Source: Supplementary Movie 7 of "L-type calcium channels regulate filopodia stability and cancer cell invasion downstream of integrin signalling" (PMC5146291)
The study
The authors use drug treatments, gene silencing and live imaging to ask what controls filopodia (thin, actin-rich, finger-like protrusions) in cultured cancer cells, and how filopodia relate to cell adhesion, migration and invasion.

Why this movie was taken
To follow a filopodia marker and an adhesion protein together in living cells. MDA-MB-231 human breast cancer cells transiently express fluorescently tagged MYO10, a molecular motor used to induce and visualise filopodia, and talin-1-GFP, an integrin activator. Cells are on fibronectin; no drug treatment is mentioned. Left panel: MYO10 in grey (labelled MYO10-RFP; the caption says mCherry). Middle: talin-1 in grey (labelled TLN1-GFP). Right: merge, MYO10 red and talin-1 green. TIRF microscopy, 100x objective, which shows mainly the part of the cell close to the glass. One image every 5 s; printed clock from 00:00 to 21:20 min. Scale bar 5 µm.

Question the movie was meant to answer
Where are MYO10 and talin-1 relative to each other and to the cell edge, and how does each signal change over time?

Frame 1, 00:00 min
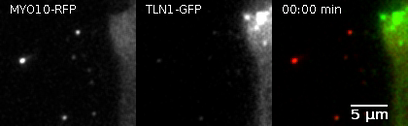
This breast cancer cell is probing the fibronectin around it with filopodia, and the movie asks whether their tips also carry adhesion machinery. In other work, MYO10 walks along bundled actin toward its growing end and gathers at filopodium tips, while its FERM domain can bind integrins. Talin-1, also a FERM protein, binds the integrin tail, switches the receptor to its high-affinity state and links it to actin, which lets an adhesion hold and bear force; it is enriched at MYO10 filopodium tips in another cell line (PMC6345628).

At the start the two proteins are distributed very differently. MYO10 is concentrated in separate puncta about 4 to 12 µm beyond the cell edge, presumably filopodium tips. The shafts are essentially unlabelled, apart from a faint tail pointing back toward the cell from the brightest, most distant punctum. Talin-1 is mostly in the cell body, packed into intense patches at the protruding corner, probably focal adhesions, where MYO10 is only diffuse and not enriched. Yet weak talin-1 spots coincide with several MYO10 puncta. The spot at the most distant one is no stronger than at a second tip with less than half its MYO10 signal, so bleed-through from MYO10 cannot explain them all. Some tips therefore probably already hold a little talin, and integrin activation could occur there, though this is not measured.

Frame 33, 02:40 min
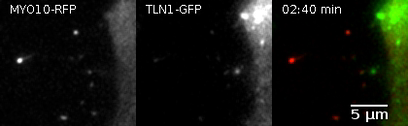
The cell has built a new talin-1 accumulation ahead of its edge, probably a small adhesion forming along a filopodium. A barely detectable talin-1 spot strengthened over the first two minutes and stayed in place, about 2 µm outside the edge, as expected if it is anchored to fibronectin. MYO10 is not enriched there, so bleed-through cannot explain this spot. The nearest MYO10 punctum lies about 1.5 µm farther out and carries weaker talin-1; if both belong to one filopodium, talin-1 is accumulating along its shaft or near its base, behind the tip.

The most distant MYO10 tip advanced only about 0.4 µm, without gaining talin-1. Its talin-1 is no stronger than at dimmer MYO10 tips, so the talin-1 signal does not simply scale with MYO10; a little talin-1 probably sits at several tips without building up.

In the protruding corner, one small talin-1 patch faded while its neighbours persisted, suggesting that individual adhesions turn over separately. The cell edge beside them crept slightly outward.

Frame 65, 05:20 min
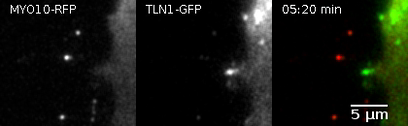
The cell is advancing a small protrusion into the site of the new talin-1 adhesion. From about 03:35, a faint bulge of cytoplasm, visible as diffuse MYO10, spreads outward there. By 04:00 a second talin-1 peak has assembled about 1 µm beyond the original spot, which persists beside it, so the adhesion grew outward rather than slid. It then brightened into a streak perpendicular to the edge. The outer peak formed close to where a MYO10 punctum had been, and that punctum disappeared as talin-1 built up. Probably a filopodial contact is being taken over by lamellipodium and reinforced under actomyosin pull, as reported for filopodial shaft adhesions in fibroblasts (PMC4167701); talin-1 recruitment outlasting MYO10 fits this.

In the most distant filopodium, the bright MYO10 cluster stays at the tip until 04:45, then runs about 6.5 µm toward the cell by 05:20, covering over 2 µm in its fastest 5 s. Weak talin-1 travels with it. A faint MYO10 streak remains along the abandoned path, so this is either a fast retraction beside another shaft or a cluster moving along a filopodium that stays extended. Two other MYO10 tips barely moved despite similarly faint talin-1, so visible talin-1 accumulation is not required for persistence.

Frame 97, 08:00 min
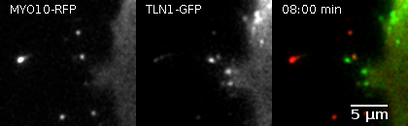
The cell is building more talin-1 adhesions ahead of its edge, and one again follows MYO10. The bright MYO10 cluster that had run inward drew about 1 µm closer by 06:15, then split at 06:35. One part returned outward, slowly at first and then about 3.5 µm in 5 s, and joined MYO10 reappearing at the original distant tip by 07:05. Such speed is near that of MYO10 moving inside filopodia (about 0.9 µm/s, PMC5077179) and a faint shaft was visible all along, so motors probably travelled along a persisting filopodium; movement within the TIRF field or overlapping filopodia could contribute. Talin-1 stayed where the cluster had paused, brightening while MYO10 faded from it, so bleed-through cannot explain it.

At the small protrusion, a second adhesion strengthened about 1.7 µm along the edge, where a MYO10 punctum had sat until about 04:25, while the earlier streak dimmed and shrank to a spot, suggesting partial disassembly or lower tension. Next along the edge, weak talin-1 coincides with MYO10 from 05:55 and persists faintly after MYO10 leaves by 07:25. Patches in the protruding corner also thinned.

Once MYO10 was back at the distant tip, talin-1 there rose by 07:50 to roughly three times its level before the excursion. MYO10 is too bright on the display for the two gains to be compared exactly.

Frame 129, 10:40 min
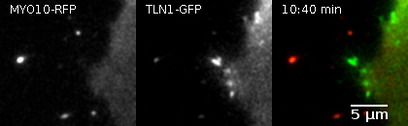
The cell is reinforcing its advanced filopodial contact into an elongated adhesion. Its talin-1 spot brightened and stretched from roughly 0.9 to 1.2 µm by 09:20, mainly by extending toward the cell body, then shifted slightly inward. This suggests growth under actomyosin pull, though tension is not measured here.

Beside it, MYO10 dimmed, briefly returned at 08:55 and was gone by 09:25. The talin-1 spot there first dimmed with it, then brightened after MYO10 had gone and joined the streak. This is another case of talin-1 building up where the motor has left, although the images cannot show that its departure is required.

Along the small protrusion, a third talin-1 adhesion strengthened about threefold between 08:40 and 09:40. It has no MYO10 enrichment now, but it grows from the faint talin-1 left within about 0.5 µm of where a MYO10 punctum had paused until about 07:20. All three contacts in this row thus lie within about 0.7 µm of earlier MYO10 puncta, although their filopodia cannot be traced. The protrusion widened behind the row while the first adhesion weakened, consistent with turnover as the edge spreads.

The most distant MYO10 tip stayed nearly stationary. Its talin-1 fluctuated around a level several times that of the first minutes, but remained far weaker than in the adhesions, so this tip persists without maturing.

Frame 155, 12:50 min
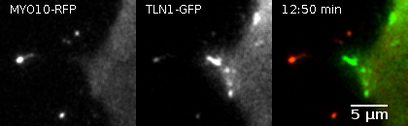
The cell is extending its main filopodial contact outward. Weak talin-1 appears just beyond the adhesion's outer end by 12:05, becomes a distinct spot by 12:30, and joins it by 12:50 into a streak about 2 µm long. The inner end stays nearly in place, so this is assembly at the outer end rather than sliding. No MYO10 punctum marks that end, so this growth does not need visible local MYO10 enrichment. Cytoplasm fills in behind the streak, probably as the lamellipodium spreads along it, while one talin-1 spot farther along the protrusion weakens.

The lower MYO10 punctum nearest the edge fades without talin-1 replacing it, so motor loss alone does not predict adhesion.

In the most distant filopodium, MYO10 spreads along the shaft until 11:45, is back at the tip 5 s later, then shifts about 1.8 µm inward by 12:10 and forms two puncta that far apart by 12:15 before concentrating at the tip again. Rearward transport with resupply, a second filopodium or movement within the TIRF field could explain this. Talin-1 follows each rearrangement, as expected if some talin-1 moves with the MYO10 cluster; bleed-through could add to this resemblance.

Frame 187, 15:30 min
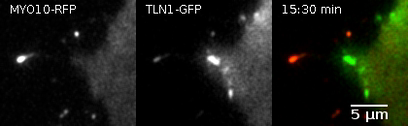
The cell keeps its main talin-1 adhesion nearly fixed while MYO10 moves back and forth in the filopodia beyond it. In the most distant filopodium, the bright MYO10 cluster shifts about 2.6 µm toward the cell between 13:20 and 14:05, leaving a weak distal signal, then is back at the tip by 14:20. A second cycle follows: MYO10 spreads inward along the shaft, splits into two puncta about 1.8 µm apart at 15:00, and gathers at the tip again by 15:15. This gradual inward drift and return within about 10 s suggest that the filopodium stays extended while motors are carried rearward with actin and the tip is rapidly replenished, although bending or overlapping filopodia could look similar. In other cells, MYO10 patches have been seen moving rearward at the speed of actin (PMC6689027). A weak rear MYO10 punctum carries disproportionate talin-1 at 14:35, so bleed-through does not explain everything there.

At the protruding corner, a talin-1 spot forms by 13:45 ahead of the edge and persists without matching MYO10, while the patch behind it weakens. Along the small protrusion, talin-1 thins between the main adhesion and the persisting lowest one. A lower MYO10 punctum near the edge reappears without talin-1, so its earlier fading need not mean that the filopodium was lost.

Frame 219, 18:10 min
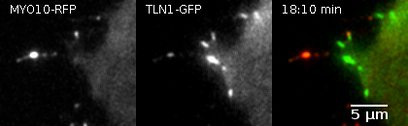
The cell is building two more talin-1 adhesions behind MYO10-marked filopodium tips. Above the main adhesion, a long-present dim MYO10 punctum brightens from 16:10, gains weak talin-1 and has moved about 1 µm outward by 17:15. Talin-1 forms a faint streak behind it, then from 17:20 condenses about 1.5 µm nearer the cell and brightens further by 18:10. The tip meanwhile probably swings toward the most distant filopodium and can no longer be distinguished from its puncta. Talin-1 probably engages integrins along the shaft, so a contact can mature without the MYO10 tip stopping there.

At the neighbouring upper tip, talin-1 strengthens and extends toward the cell while MYO10 stays at the outer end. This offset argues against bleed-through and shows that talin-1 can accumulate before MYO10 leaves. The talin-1 spot ahead of the protruding corner brightens too.

The lower tip, nearly stationary until now, loses its bright MYO10 at 17:25: the cluster jumps over 1 µm cellward within 5 s and lies about 2.5 µm from its old site by 18:00, without building talin-1, as expected for weak anchorage. In the most distant filopodium, MYO10 again shifts inward, by about 1.5 µm between 17:15 and 17:45, leaving a weak distal signal. This repeat fits rearward transport, although bending remains possible. The main adhesion stays in place.

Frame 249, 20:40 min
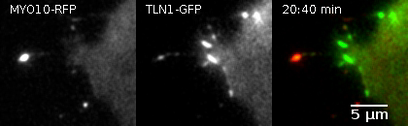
The cell matures the upper of its two newest talin-1 contacts, while the neighbouring one weakens and then recovers. The first brightens and lengthens from roughly 1.2 to 1.5 µm by 19:50, then stays in place, without MYO10 enrichment. At the neighbour, MYO10 leaves by 18:55 and talin-1 falls by nearly half by 19:05, then climbs back past its starting level by 20:20 without MYO10 on it. Motor departure therefore neither ensures nor prevents talin-1 accumulation, assuming this is the same contact.

The main adhesion narrows slightly while a small talin-1 branch forms beside its outer end from 19:50. The newer spot ahead of the protruding corner brightens by 18:25 and stays intense. Talin-1 weakens in the spots farther along the small protrusion, again suggesting separate turnover.

In the most distant filopodium, MYO10 is back at the tip by 18:20, about 1.9 µm outward within 10 s, and remains concentrated there, supporting a persistent shaft with motors redistributing. By 20:40, talin-1 spots along that shaft are relatively strong for their faint MYO10, so bleed-through probably does not explain them. The displaced lower MYO10 cluster drifts about 1.2 µm farther cellward without building talin-1, while faint MYO10 reappears at its old tip site; part of that filopodium, or another, may therefore still extend there.

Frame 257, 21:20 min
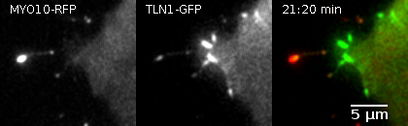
The cell extends a filopodium from its newest talin-1 branch and puts talin-1 along the shaft. A MYO10 punctum near the main adhesion moves about 2.5 µm outward between 20:40 and 20:55, then stops. From about 21:00, a thin talin-1 line joins the branch to this tip, and weak talin-1 coincides with the MYO10 there. The shaft has little MYO10, so bleed-through cannot explain the line. Talin-1 is thus strongest near the base, possibly because contacts there are older or under more load.

The recovering neighbouring contact keeps strengthening: talin-1 brightens by about a third and elongates there while the MYO10 punctum just beyond disappears by 20:55. Its earlier weakening was therefore not final disassembly, assuming this is the same contact.

In the most distant filopodium, MYO10 stays concentrated at the slightly advanced tip while a second punctum appears toward the cell and moves inward, again fitting rearward transport. The lower punctum vanishes without building talin-1. Talin-1 patches at the protruding corner dim late while the main adhesions stay bright, suggesting local turnover.

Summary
This breast cancer cell probes fibronectin with MYO10-tipped filopodia, assembles talin-1 adhesions on or near some of them, and spreads toward these sites. At 00:00, MYO10 marks puncta up to 12 µm beyond the edge, while talin-1 is mostly in patches at the protruding corner. A stationary talin-1 spot builds outside the edge by 02:40, grows outward by 05:20 as a MYO10 punctum disappears, and cytoplasm follows. Further adhesions form along the edge by 09:40, each near an earlier MYO10 punctum, and the main contact reaches about 2 µm by 12:50. Around it, the edge advances roughly 5 µm over the movie. From 16:25, two more talin-1 contacts form at or behind MYO10 tips; one weakens after 18:35 and recovers by 20:20. Talin-1 patches at the protruding corner thin until about 17:00, when a newer spot ahead of them brightens. The most distant filopodium apparently persists, with MYO10 shuttling along it. Probably talin-1 links integrins to actin and stabilises selected contacts under actomyosin pull, but neither integrin activation nor force is measured here.

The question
The movie answers this partly: clearly for position and timing, not for cause. MYO10 is concentrated at presumed filopodium tips ahead of the edge, whereas strong talin-1 lies nearer the cell, in adhesions at or just outside the edge (00:00, 12:50, 21:20). Weak talin-1 also sits at several tips. Bleed-through cannot explain all of it: in the first minutes three tips have equal talin-1 although one has at least twice the MYO10, and in the study's calcium-probe movies many bright MYO10 tips give almost no signal in the other channel. MYO10 puncta move, fade and reappear; strong talin-1 spots mostly stay put, brighten, elongate and sometimes weaken. Talin-1 may build as MYO10 disappears (05:20), behind a tip that still holds MYO10 (18:10), or along a shaft (21:20). Outward growth of the main contact (12:50) has no visible local MYO10. One region of one cell, without an actin marker, cannot establish a required sequence.

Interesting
First, strong talin-1 often forms behind MYO10 or where it has just been. MYO10 might start contacts that talin-1 later reinforces, in line with a proposed model of integrin tethering by MYO10 followed by activation by talin (PMC8456781). The offset is fairly certain, a causal hand-off is not. Optogenetic displacement of MYO10 from chosen tips, with an actin marker, would test it.

Second, MYO10 in the most distant filopodium repeatedly shifts inward by about 1.5 to 2.6 µm, then is back at the tip within about 10 s (14:20, 18:20), after one excursion of over 6 µm (04:45 to 07:05). The smaller cycles could reflect rearward actin flow plus rapid motor resupply; the large inward run seems too fast for such flow. I am moderately confident; bending or overlapping filopodia remain possible. Actin speckles and photoactivated MYO10, imaged in three dimensions, would distinguish these.

Third, that filopodium lasts for the whole movie although its talin-1, which rises several-fold after 07:05, stays far weaker than in the adhesions, while the edge advances where strong talin-1 contacts gather. Contact maturation, rather than tip survival, might guide protrusion. This is tentative, since spreading could itself promote adhesions. Ablating single contacts, or acutely inactivating talin-1 with talin-2 controlled, while tracking the edge would test it.

